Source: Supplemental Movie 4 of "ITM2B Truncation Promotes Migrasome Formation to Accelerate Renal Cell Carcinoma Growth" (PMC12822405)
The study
The authors work with kidney cancer cells and mouse tumours and ask what ITM2B, a single-pass membrane protein that is often cut by proteases, does in them. They look at its relation to migrasomes, vesicular organelles that form on the retraction fibres left behind migrating cells.

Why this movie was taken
It is part of the live-imaging series on ITM2B transport. Human 786-O renal carcinoma cells express ITM2B with GFP on its N-terminal side and mCherry on its C-terminal side. Green alone reports the N-terminal fragment, red alone the C-terminal fragment, and yellow (both signals) full-length protein. Single panel, no drug treatment mentioned. Live migrasome imaging in the paper was confocal, on fibronectin-coated dishes. The printed clock runs from 00:00 to 04:33; its unit is not stated, but is probably hours:minutes. No scale bar is visible in the two frames seen.

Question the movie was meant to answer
Where are the full-length, N-terminal and C-terminal forms of ITM2B found over time in a living cell?

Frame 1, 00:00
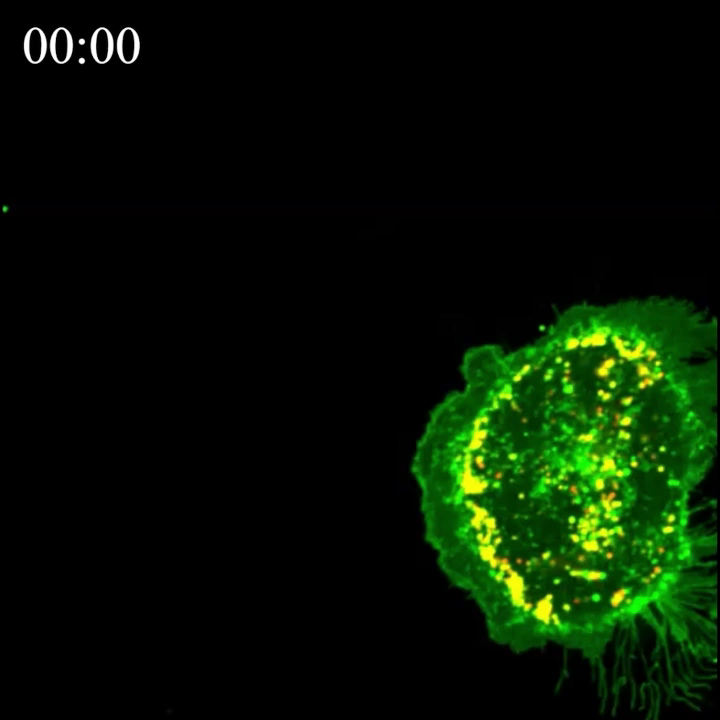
ITM2B is a single-pass membrane protein, and other work places its N-terminus in the cytosol and its C-terminus in the vesicle lumen or outside the cell. There, furin trims the C-terminal end, ADAM10 can shed the outer domain, and SPPL2 proteases can cut the membrane stub. The two tags therefore let the movie follow where the protein stays whole and where its pieces go, including whether any form enters retraction fibres and their migrasomes.

At the start, this 786-O cell already sorts the forms. The plasma membrane, including the thin lamella and the retraction fibres, carries GFP almost alone, so most surface ITM2B has probably lost its C-terminal end. Both tags coincide in vesicles packed around the rim of the thick cell body and clustered in its interior, marking full-length protein, although two fragments sharing one vesicle would look the same. A few mCherry-dominant puncta probably hold released C-terminal fragment in endolysosomes, where mCherry resists acid and proteases.

The cell appears polarised, with a broad lamella facing open substrate and fibres fanning from the opposite side. This suggests it has been retracting from there, but one frame cannot prove direction. No clear migrasomes swell on the fibres yet.

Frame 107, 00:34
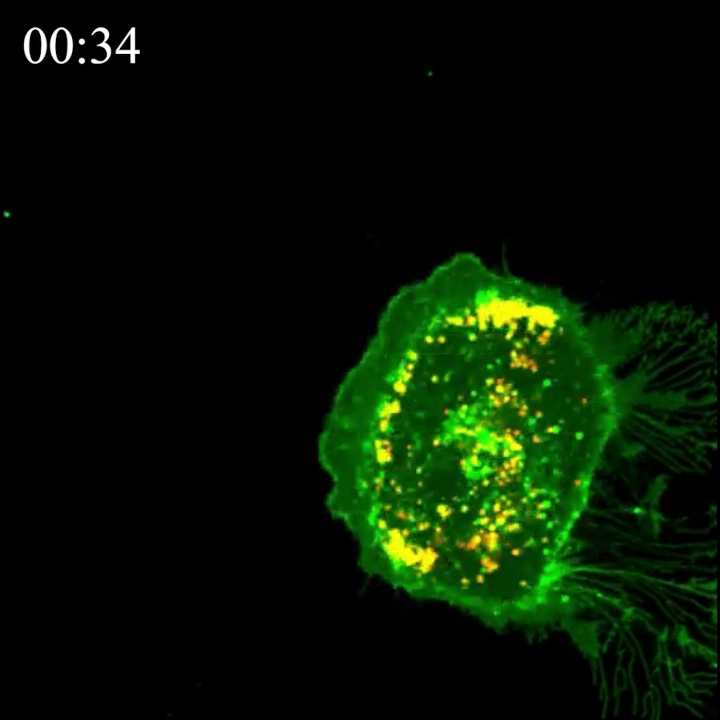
The cell is crawling onto open substrate, which confirms the polarity suspected earlier: its body advances by roughly a third of its width behind the broad lamella, fairly steadily. Behind it, the trailing sheet withdraws and leaves long, branching retraction fibres where adhesions probably still hold the membrane to fibronectin.

The newly exposed fibres carry GFP with almost no mCherry, so the N-terminal form passes into them with the plasma membrane. Double-labelled vesicles stay in the body, and their arc behind the lamella gathers into large clusters at its two flanks. Motor transport along microtubules probably keeps these vesicles near the front, which would help exclude full-length protein from the rear.

A GFP-rich cluster persists in the cell centre, perhaps Golgi or recycling endosomes. Its GFP excess could mean cleavage there, or new protein whose mCherry has not yet matured. A few GFP spots sit on the fibres, but none is clearly a swelling migrasome.

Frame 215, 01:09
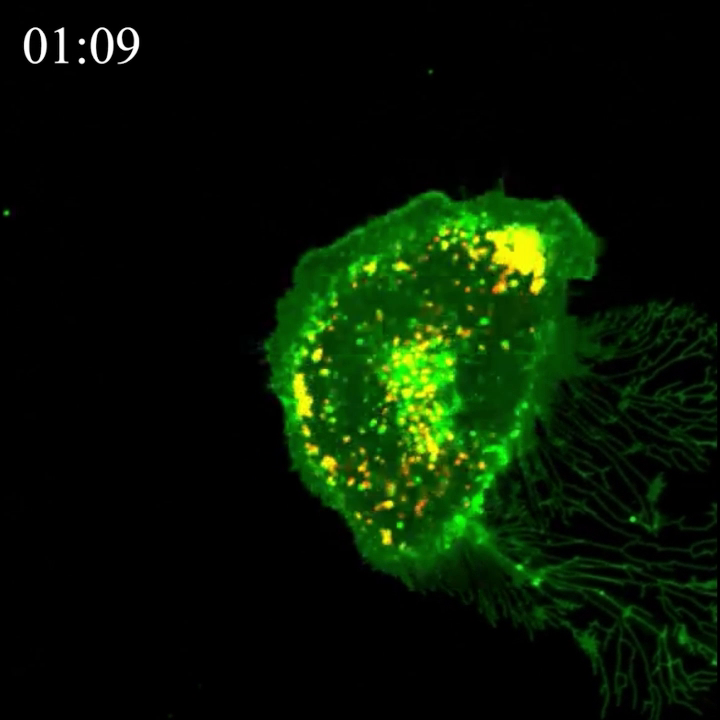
The cell is turning. A new lamellipodium bulges out at one flank by 00:40, widens, and merges with the old lamella by about 01:04 into one front facing the new heading. The large double-labelled vesicle cluster was already at that flank before the bulge appeared, and it compacts and advances behind it. The opposite flank's cluster disperses into scattered vesicles as the lamella there narrows. These vesicles probably follow a reorienting microtubule array. They might also deliver membrane or integrins to the new front, but timing alone cannot show that they drive the protrusion.

At the rear, the trailing sheet draws out into more branching fibres, again carrying GFP almost alone, which strengthens the case that mainly the N-terminal form is left behind. GFP concentrates along the narrowing rear margin, where membrane probably folds or ruffles as it retracts. A bright GFP spot on the older fibres stays in place without clearly swelling, so it is not yet a convincing migrasome.

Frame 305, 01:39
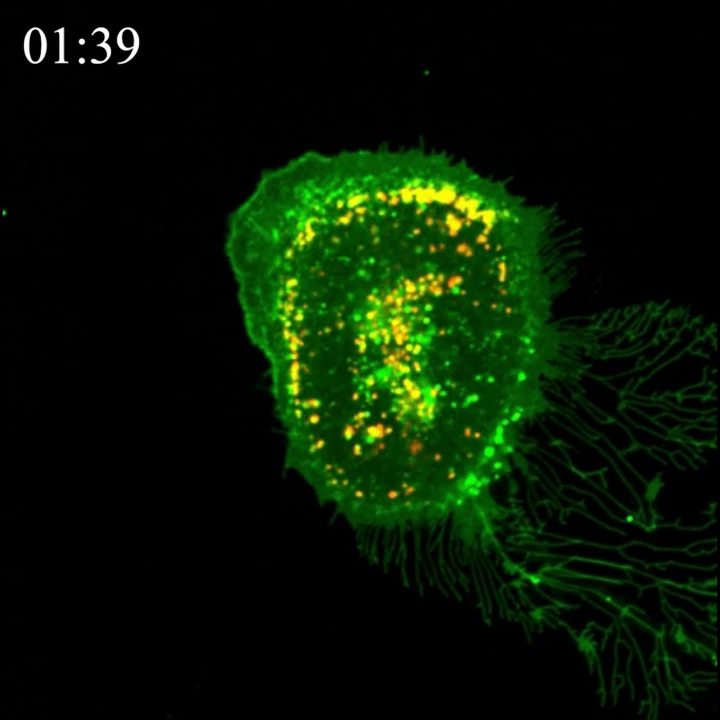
The cell turns again, this time back across its front. Its lamella withdraws from the flank that had bulged out, leaving short fibres there by about 01:24, and spreads over the opposite front shoulder. The large double-labelled cluster stays packed at the withdrawing flank until roughly 01:34, then unpacks into an arc behind the front by 01:39. The new lamella therefore grew where such vesicles were sparse, which weakens the earlier idea that their delivery drives protrusion. They more likely rearrange after the front moves, probably along microtubules; a file of them also now links the cell centre toward that flank.

The central GFP-rich cloud thins into separate puncta, while small GFP-dominant spots multiply behind the lamella. N-terminal fragment may be leaving in carriers or being endocytosed there. Along the rear margin, GFP resolves into rounded spots, so some may be endosomes rather than only the folds suggested earlier. The retreating rear draws out parallel fibres carrying GFP almost alone, still without clear migrasomes.

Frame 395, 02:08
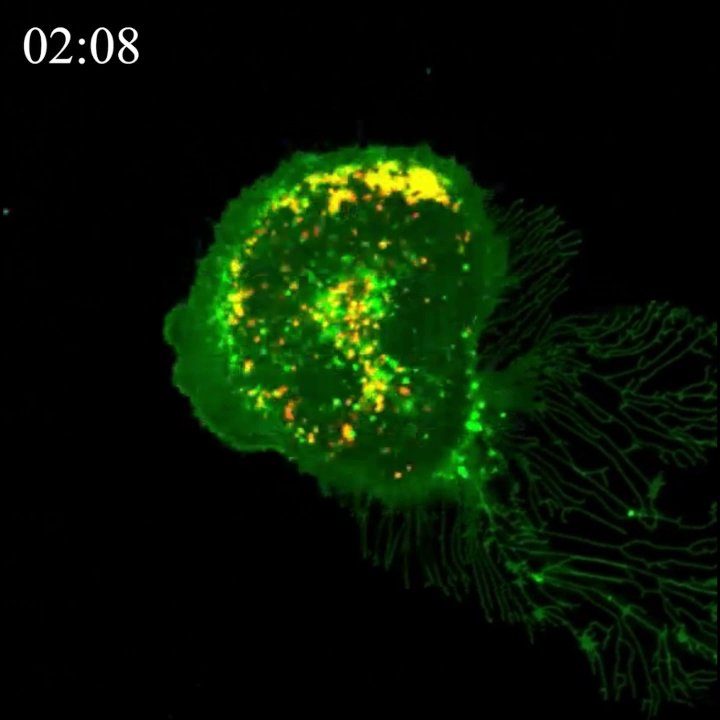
The cell keeps steering by passing protrusion along its front: the lamella sweeps from the front shoulder, down the leading side, to the opposite corner by 02:08, while the body follows. Actin assembly and new adhesions probably shift from one stretch of edge to the next.

Small GFP-dominant spots follow this active zone rather than lead it: they gather behind the leading-side lamella around 01:49–01:58, about 10–15 min after that stretch of edge advanced fastest. This fits N-terminal fragment being endocytosed or recycled where membrane was recently laid down. The largest double-labelled cluster instead repacks at the far flank, densest around 01:58, where the lamella narrows. The unpacking at 01:39 was therefore temporary, and full-length protein is not simply kept at the advancing front. The file toward that flank is gone by 01:44, leaving a compact central cluster with a short tail.

At the rear, fibres lengthen with GFP almost alone. Some rounded GFP spots now lie in the thin trailing membrane outside the thick body, so they might be left behind, but none is yet a clear migrasome.

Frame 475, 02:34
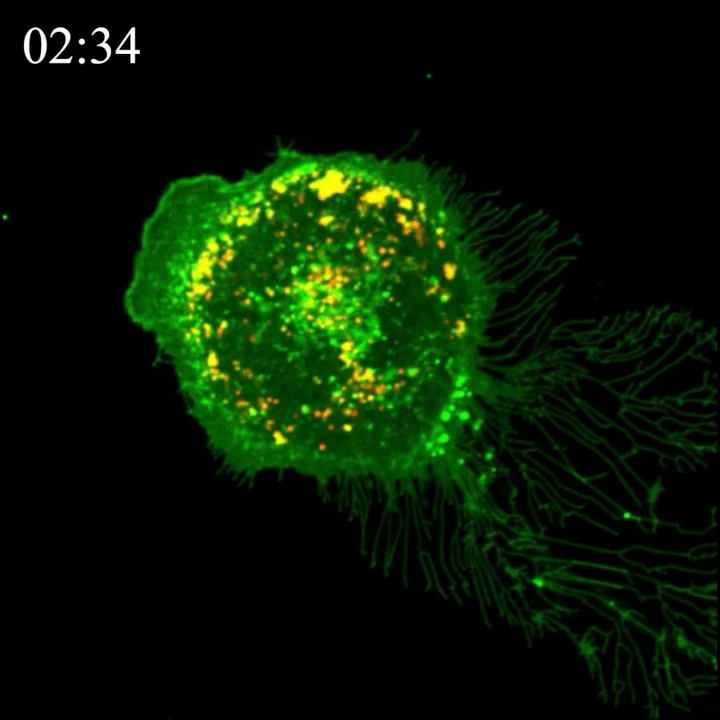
The cell switches between two competing fronts. The corner lamella persists to about 02:17, when a second lamellipodium begins to bulge from the opposite front shoulder, clear by 02:21. The two coexist briefly before the new one expands and the old lobe shrinks back, leaving short fibres by 02:34. Competition for Rac-driven actin assembly or membrane tension could produce this. The body rounds up and advances only modestly.

Small GFP-dominant spots again collect behind the winning lamella, supporting local N-terminal fragment traffic. Double-labelled vesicles briefly line the losing lobe, while the big flank cluster breaks up around 02:26–02:30 and spreads along the rim, partly regrouping by 02:34. Some now lie beside the retracting rear, yet the lengthening fibres there still carry GFP almost alone. This weakens the earlier idea that keeping these vesicles forward excludes full-length protein from fibres.

Most rounded GFP spots move with the rear margin, so they are probably endosomes rather than migrasomes; a few remain in the thin trailing membrane. Beside one of these, a faint speck carrying mCherry as well as GFP stays fixed among the fibres from about 02:09. The rear can therefore leave a little C-terminal tag behind, perhaps as endolysosomal debris.

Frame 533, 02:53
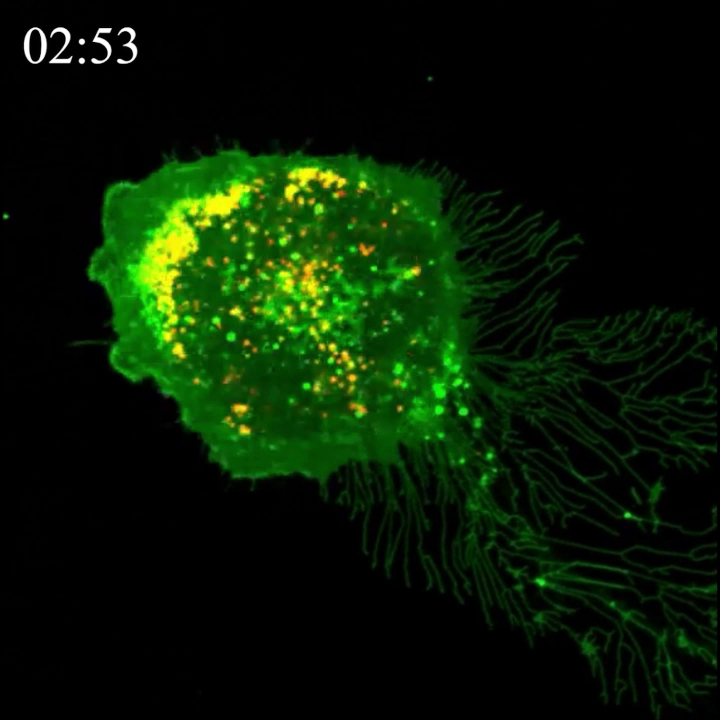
The cell settles on the front-shoulder lamella that won the earlier contest and pulls its membrane traffic in behind it. Small GFP-dominant spots were already there; double-labelled vesicles thicken along the rim from about 02:40 and pack into a dense crescent by 02:53, while the cluster at the old flank shrinks. Lamella first, crescent later supports full-length protein carriers rearranging after the front moves, perhaps along reoriented microtubules, rather than starting protrusion. The vesicle tail from the cell centre loosens after 02:47.

The front edge turns lobed while still creeping forward. From about 02:47 a second lamella spreads from the lower corner, where the losing lobe had shrunk, with few double-labelled vesicles behind it.

The rear withdraws slightly and its fibres still carry GFP almost alone. Several rounded GFP spots stay put as the body leaves, so some N-terminal-form structures are left behind, though none swells visibly into a migrasome. Far behind the cell, one old retraction fibre breaks at 02:47–02:48: a short length with the N-terminal form separates from its stem, which shortens. Tension along an adhered, ageing membrane tube probably severs it, freeing a piece of membrane from the cell.

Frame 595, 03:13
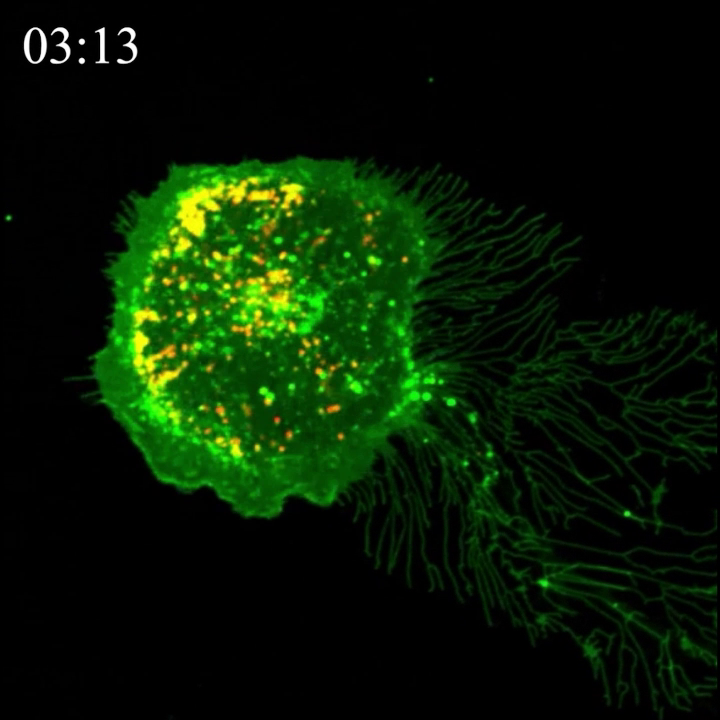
The cell hands its front over once more, now to the lower-corner lamella. That lamella widens from about 02:57 and pushes out lobed, ruffling edges by 03:04–03:13, while the front-shoulder lamella stops, narrows and leaves short fibres by 03:10. Actin assembly has probably shifted along the edge again.

Traffic follows in sequence. Small GFP-dominant spots gather behind the widening lamella by about 03:06, some ten minutes after it began to spread. The double-labelled crescent then breaks up, and a second cluster forms nearer the new front by 03:10, while part stays at the shoulder. N-terminal fragment traffic thus follows protrusion with a short delay rather than leading it, with full-length carriers rearranging later still. The vesicle tail has gone, leaving a compact central cluster with a GFP-rich patch on its rear side.

The rear pulls in clearly, and several rounded GFP spots without mCherry now lie on the fibres outside the body. These are the best migrasome candidates so far, but they were already round, and no smaller, before the body withdrew, so stranded endosomes remain possible.

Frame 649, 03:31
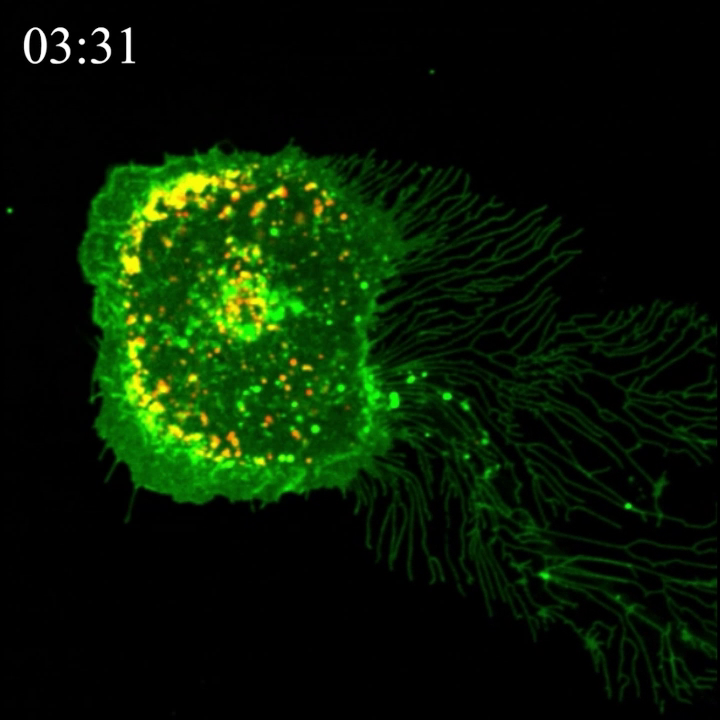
The cell now protrudes on two fronts and pulls its body forward between them. The lower-corner lamella swings toward the leading side by about 03:22, and a second lamellipodium buds below the front shoulder from 03:20–03:23 and broadens by 03:31. For now neither suppresses the other, so protrusion is not strictly winner-takes-all.

Double-labelled vesicles had stayed packed at the shoulder since 03:13, and the new lamella begins beside that cluster, where few of them lie. From 03:27 the cluster unfolds into an arc behind the lamella, so full-length carriers again rearrange after protrusion starts. Another stream spreads along the lower rim behind small GFP-dominant spots, leaving a nearly continuous leading arc. The central cluster rounds up, with GFP-rich patches beside it, probably around the Golgi or recycling compartment.

The rear withdraws further, stranding more round GFP spots among the fibres; one carries faint mCherry, the others none detectable. One just behind the margin looks larger at 03:31, but two separate spots lay there until 03:29, so overlap is more likely than migrasome swelling. The fibre fragment freed earlier breaks into small GFP beads by 03:19, as retraction fibres are known to do when they shed small sealed vesicles called retractosomes (PMC12408842).

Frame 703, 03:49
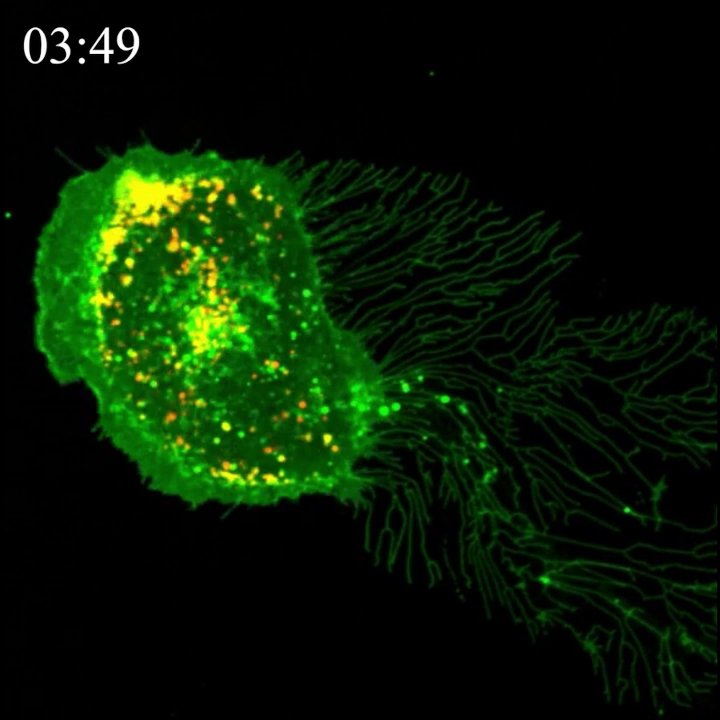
The cell ends its two-front phase in favour of the front shoulder: that lamella broadens steadily from 03:34 while the lower-corner one narrows to a rim. Coexistence was therefore temporary, and Rac-driven actin assembly has probably concentrated at one edge again. The body elongates obliquely because its upper rear retracts readily while the lower rear corner barely moves, probably still held by adhesions.

Double-labelled vesicles pack into a dense shoulder cluster by 03:37–03:40 and stay there as the lamella grows, while the lower-rim stream breaks up. Here full-length carriers accumulate alongside protrusion, so their timing relative to it varies. By 03:49 a vesicle tail again extends from the central cluster toward the shoulder, suggesting microtubule-guided traffic, although its direction is unresolved.

The newly exposed fibres carry GFP almost alone. The enlarged GFP spot behind the rear margin now resolves into two, which favours overlap over migrasome swelling; neighbouring spots stay stranded.

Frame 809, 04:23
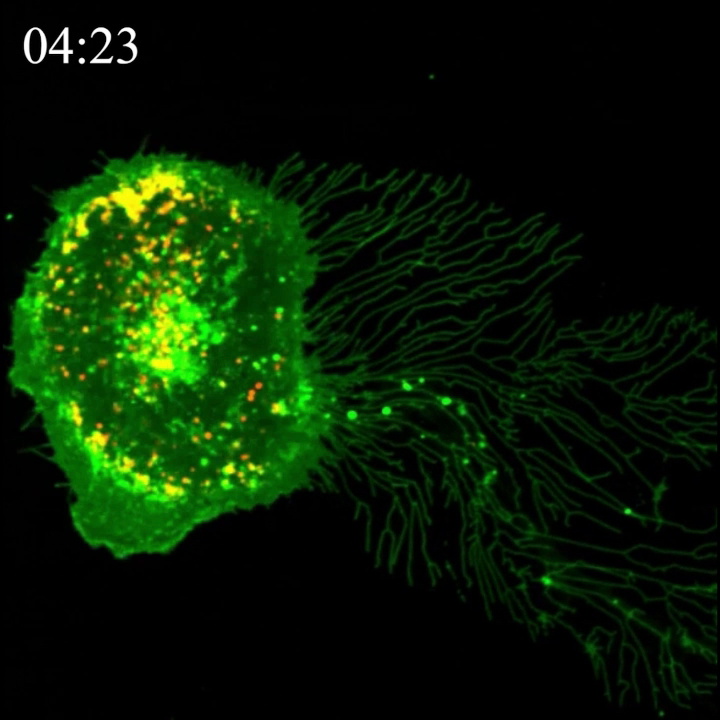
The cell steers its protrusion from the front shoulder along the leading side to the lower corner. The shoulder lamella narrows as this zone shifts, and a small corner lobe, visible by 04:00–04:06, expands mainly after 04:12. The anchored lower rear corner finally pulls in, probably as adhesions release. The upper rear instead recedes until about 04:00, then re-spreads slightly over its fibres, so retraction is locally reversible.

A double-labelled vesicle cluster near the lower rear disperses after 04:00, and vesicles form an arc that thickens behind the corner lobe. The shoulder cluster persists despite its shrinking lamella, again separating full-length carriers from protrusion itself. The tail from the centre toward that cluster broadens, while the central GFP-rich patch enlarges, perhaps through N-terminal fragment recycling.

The fibres still carry GFP almost alone. The paired GFP spots separate as one is drawn bodyward, mostly by 04:00; neither clearly swells, so stranded endosomes and migrasomes remain indistinguishable.

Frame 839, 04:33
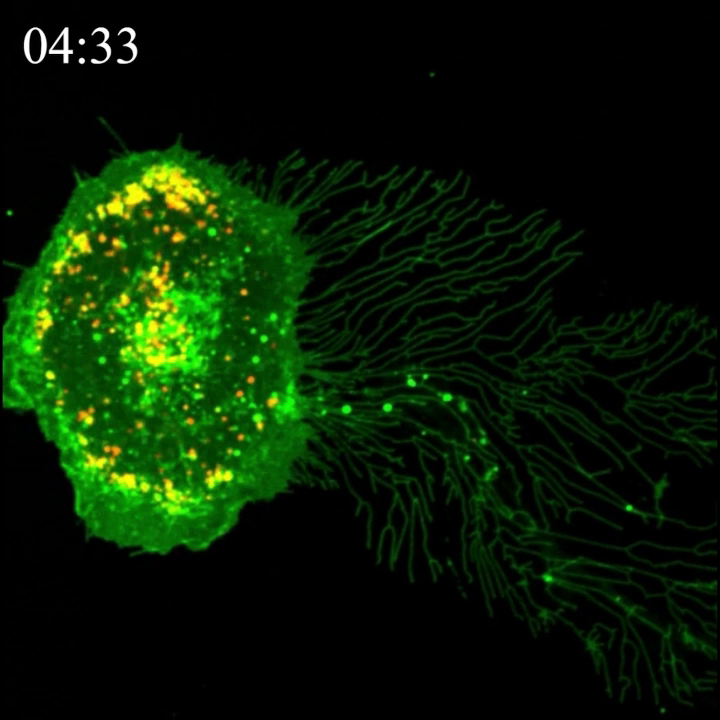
The cell again divides its protrusion between two edges. By 04:29 the leading side and lower corner form one nearly straight front, but it then notches inward, separating a ruffling lamella on the mid leading side from a corner lobe that widens rearward without advancing much. The shoulder meanwhile draws in slightly and leaves a thin fibre, so actin assembly has probably shifted away from it.

The broad double-labelled tail between shoulder and centre thins by about 04:29, leaving a short stalk on the central cluster, and the shoulder cluster later loosens. Double-labelled vesicles line the mid leading rim by 04:33, behind a lamella already spreading, so here full-length carriers lag again. The central GFP-rich patch loosens while round GFP-dominant spots multiply between it and the rear, perhaps N-terminal fragment leaving in endosomes, though focus could contribute.

The rear barely moves. At the movie's end its fibres still carry GFP almost alone, and the stranded GFP spots have not visibly swollen, so their identity as migrasomes remains unproven.

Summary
This migrating 786-O cell sorts ITM2B by form: N-terminal-form protein spreads over the plasma membrane and passes into retraction fibres, while vesicles carrying both tags stay almost entirely in the body. The pattern is present at 00:00, probably because the C-terminal end is cut off before or at the surface.

From 00:34 the cell crawls onto open substrate, with adhesions probably holding its rear membrane as it draws out fibres. It steers by repeatedly moving protrusion along its front (turns near 01:09 and 01:39, competing lamellae from 02:21, two fronts at 03:31 and again at 04:33). Small GFP-dominant spots gather behind each stretch of edge about 12–20 min after it advances. Double-labelled vesicles tend to be densest where the edge is not advancing (00:39–03:59), with exceptions such as the flank bulge before 01:09, so they do not simply drive protrusion.

As the rear withdraws, round GFP spots are left among the fibres, clearly from about 02:50. Most older fibres persist to the end, but one breaks at 02:47 and its fragment beads by 03:19.

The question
The movie answers partly. N-terminal form: plasma membrane, lamellae, small spots, rear spots and fibres throughout, clearest at 02:53, 03:31 and 04:33. Full-length protein: probably the double-labelled vesicles at the rim and centre (all frames), although two fragments sharing a vesicle would look the same. C-terminal fragment: at most scattered mCherry-dominant puncta in the body (00:00, 01:39, 03:31); secreted fragment would escape detection. Positions within the body shift, but this division persists.

The fibres themselves show no measurable mCherry, yet exclusion is not absolute: a faint speck with both tags stays among them from 02:09 to the end, and one stranded spot carries faint mCherry. The tracked stranded spots keep a steady size, and the oldest bright spot on the fibres is unchanged from 00:29 to the end, so migrasome identity is unproven. In another GFP movie of this series a vesicle on a fibre more than doubles in diameter within an hour; in a two-colour one, swelling starts only after 05:24, so this movie may be too short. This is one cell.

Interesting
1. The cell leaves preformed, mostly N-terminal-form compartments behind: round GFP spots crowd the rear margin at 01:39 and lie along fibres by 03:31 and 04:33. I am confident that spots are stranded without swelling, unsure what they are. Image longer with TSPAN4 and Rab7 or LAMP1, then use correlative electron microscopy.

2. The two vesicle classes relate oppositely to protrusion: GFP-dominant spots trail it, double-labelled ones mostly sit beside it. The first may be endocytic or recycling carriers, the second late endosomes or secretory carriers held by microtubules. The timing is measured, the mechanism a guess. Add Rab and microtubule markers, depolymerise microtubules with nocodazole, and trigger protrusion with photoactivatable Rac.

3. A GFP-rich patch recurs beside the double-labelled central cluster (03:31, 04:33). It could be a recycling or Golgi site holding cleaved protein, or new protein with immature mCherry. Confidence is moderate for the patch, low for its cause. Swap the tags, add Golgi and Rab11 markers, block synthesis with cycloheximide, and inhibit furin or ADAM10.

